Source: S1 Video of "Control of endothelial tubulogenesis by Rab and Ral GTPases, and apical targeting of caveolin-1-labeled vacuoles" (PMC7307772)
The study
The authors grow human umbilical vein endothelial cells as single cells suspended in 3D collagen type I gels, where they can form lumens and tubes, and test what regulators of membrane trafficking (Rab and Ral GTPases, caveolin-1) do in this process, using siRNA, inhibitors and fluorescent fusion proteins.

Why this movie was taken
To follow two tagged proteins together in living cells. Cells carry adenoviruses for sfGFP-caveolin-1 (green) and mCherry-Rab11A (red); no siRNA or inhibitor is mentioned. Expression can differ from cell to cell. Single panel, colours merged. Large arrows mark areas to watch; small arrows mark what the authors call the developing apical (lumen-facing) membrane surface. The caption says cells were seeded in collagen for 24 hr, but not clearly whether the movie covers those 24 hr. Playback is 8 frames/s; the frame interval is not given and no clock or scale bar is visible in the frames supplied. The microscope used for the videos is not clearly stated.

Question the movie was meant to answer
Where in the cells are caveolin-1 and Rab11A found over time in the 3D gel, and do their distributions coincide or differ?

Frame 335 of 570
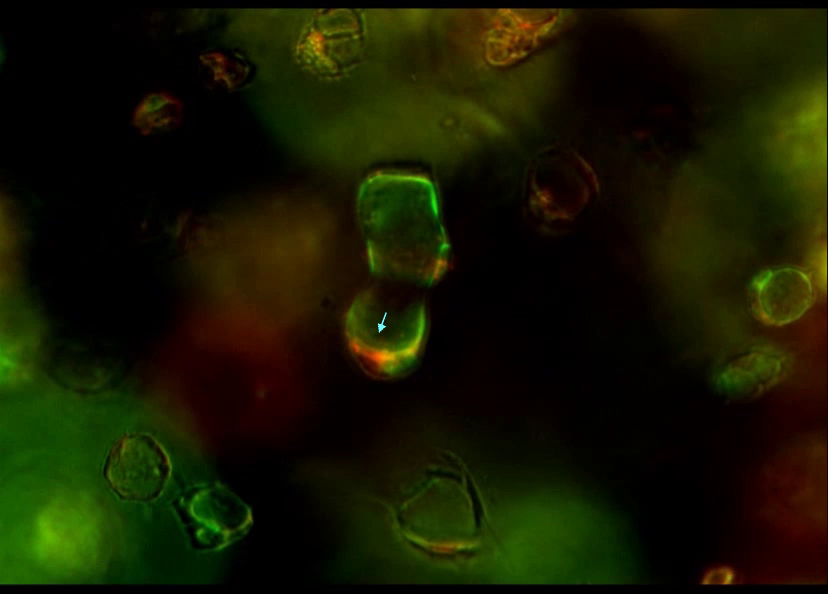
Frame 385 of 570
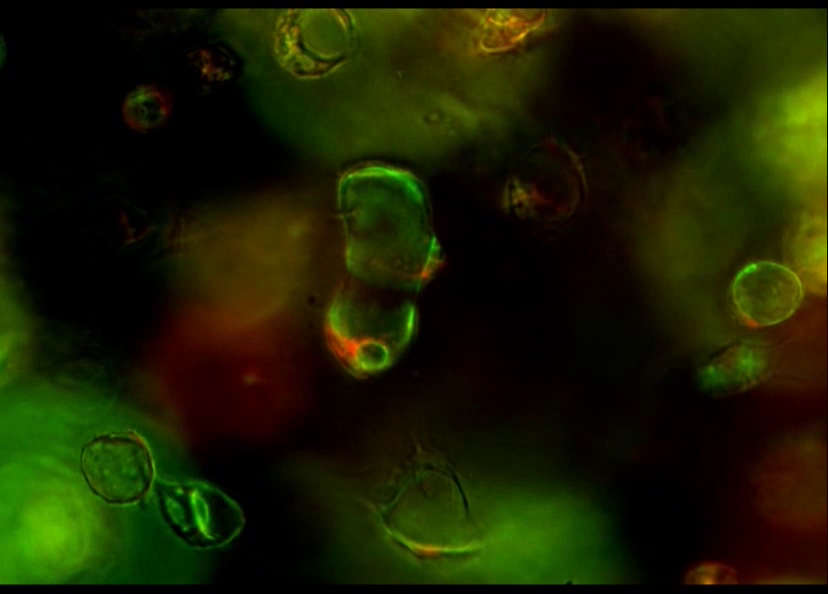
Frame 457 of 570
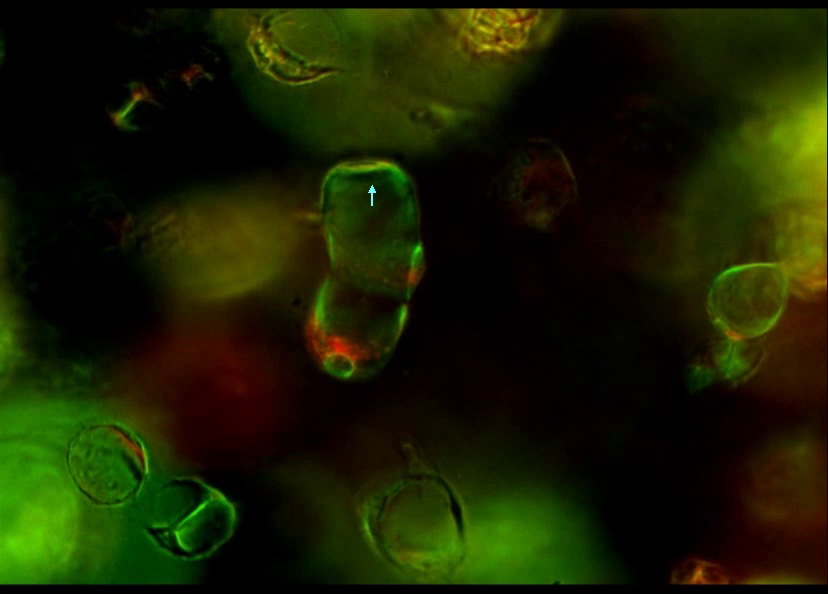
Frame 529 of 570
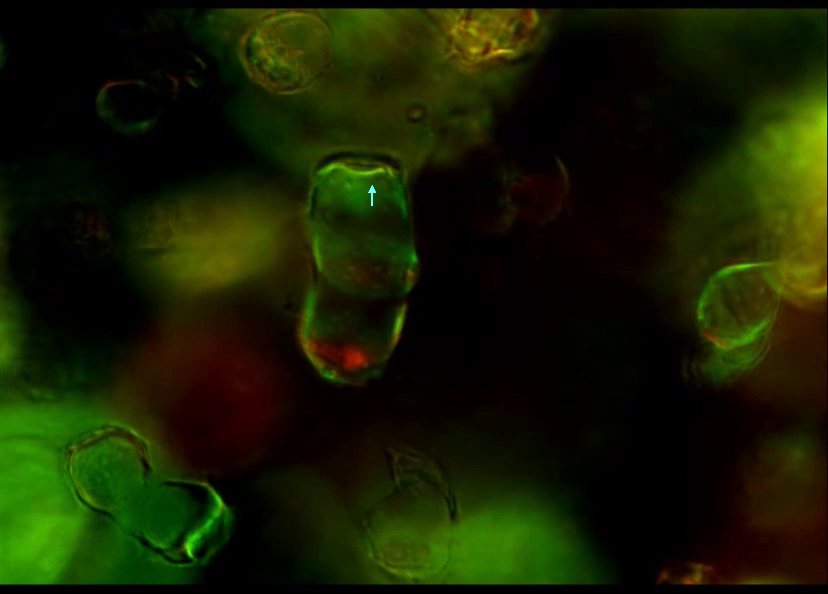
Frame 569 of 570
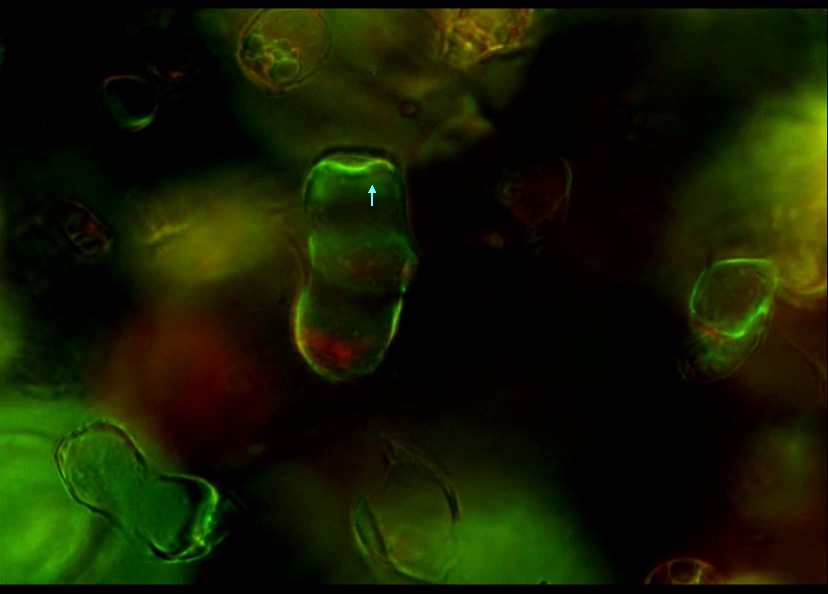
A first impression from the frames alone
Two independent tubes end in the same structure: a flat caveolin-1-bright membrane backed by an unlabelled compartment. Seen: the main tube's far end has a strong caveolin-1 line set in from the outer rim, with a weakly labelled cap behind it. The second lower-left cell likewise has a bright, nearly straight caveolin-1 band separating its main space from a dark compartment at the far end. Inference: blunt tube ends may place a nucleus or second vacuole behind a caveolae-rich apical membrane. Caveolae are known to buffer membrane tension, so enrichment there could reflect mechanical load, but two membranes seen edge-on would also look bright. The notes treat the two structures separately.

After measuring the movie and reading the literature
Bright caveolin lines at tube ends are expected
Two blood-vessel cell tubes in one movie each show a bright caveolin-1 line near one end, but the spaces behind the lines behave in opposite ways, and the paper already shows bright caveolin-1 on lumen membranes beside the nucleus.

The movie has no nuclear, fluid or membrane dye, so the identity of the spaces behind the lines cannot be tested. What follows concerns one main tube and one lower-left cell.

Endothelial cells in collagen hollow themselves out by gathering fluid vacuoles and fusing them into a lumen. The first reader saw two tubes ending in one design: a straight, caveolin-1-bright membrane with an unlabelled compartment behind it. The bright lines are there in 2 of 2 structures. In the main tube the line is about 1.6-3.1 times as bright as the outer rim, in the lower-left cell about 2.5-4.3 times. There are no splices in this stretch.

The spaces behind them differ. The main cap is thin and faintly labelled, and goes unevenly from about 6-7 to 11 pixels. The lower-left space starts near 38 pixels, is almost black, shrinks to 20-24 pixels and collapses as its outer wall opens, from about frame 544. Focus changes may explain part of the main-cap trend; no blur jump accompanies the start of the lower-left collapse.

Earlier, a small bright-walled vacuole flattens into a lens where the band later lies, which suggests a wall of two membranes. The test for this is mixed. The band is double in 14 of 47 frames, but in only 2 of 24 during its flattest stage and 0 of 8 just before, and the control for false doubles returned nothing. I treat it as about even odds.

The brightness is not special to caveolin-1. Red peaks on the main line. In the other four movies, 7 of 7 hand-picked line pairs are brighter toward the cell-body side, for caveolin-1 and RalA alike, with red raised too. Thicker cytoplasm, doubled membranes and stray light may add to it; an apparently unlabelled cell shows outlines in both colours. Tension is not measured.

The source paper covers the main point: caveolin-1 vacuoles fuse near the nucleus to form the apical membrane. Fig 9 shows bright caveolin-1 between lumen and nucleus, including the same Rab11A pairing, and a bright wall between two lumens. One panel (9B, 48 hr) also has bright caveolin-1 away from the nucleus, so the nucleus is not the only such place. Fig 11 shows Src on vacuoles and the apical membrane, and a related study reports the same perinuclear geometry.

So the best reading is two ordinary arrangements that look alike in one plane: a lumen membrane over a thin cell body, and a wall beside a second fluid space. Left over is one event in one cell, the collapse of that far space, with no cause tested.

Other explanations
1. One shared structure: both have a bright inner line; against it, opposite trends and a cap that is not dark. About 0.2, since focus could alter the main-cap trend.
2. Caveolae gathered by membrane tension: linked in other cells (abstract openings only); nothing here measures tension, and RalA and red markers are raised at similar places. Untestable here; about 0.05 as main cause.
3. Geometry and optics (edge-on or doubled sheets, thicker cytoplasm, refraction): channels correlate and the band is double in 14 of 47 frames; against it as the whole story, confocal Fig 9 shows uneven caveolin-1 round lumens, and the band is mostly single when flattest. Large contributor, about 0.5; overlaps the best explanation.
4. Lower-left dark space is a nucleus: size could fit; against it, it collapses as its outer wall opens. About 0.2.

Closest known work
Nearest, opened: PMC7307772 (source): same marker and cells, bright apical caveolin-1 beside nuclei, a bright wall between lumens; does not treat tube ends or the collapse. PMC5598984 (opened, keyword passages): Src/Fyn-labelled vacuoles fuse in a polarized perinuclear position to form the apical membrane; different marker. Not opened (search openings only): PMC4728208, apical membrane and cytoskeletal polarization in endothelial tubes; PMC11509677, PMC5552771, PMC9859760, caveolin-1 and membrane tension elsewhere. Left as new: at most one single-cell event, the collapse of the far compartment.

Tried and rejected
Spliced or frozen frames: none in the window. Saturation: at most 5 pixels in the main-cap region. Area of the lower-left dark space by threshold leaked in many frames, so line-profile distances carry that claim. Automatic rim finding failed in 3 of 24 main-cap frames and 3 of 33 lower-left frames. Double-membrane test: supports the reading in 14 of 47 frames, fails in 22 of 24 flat-stage frames, and its control was empty. A lasting double wall was therefore dropped as a finding. Caveolin-only enrichment dropped because red rises on the main line and RalA repeats the pattern. Tension: not testable. No scale or frame interval, so no micrometres or rates.

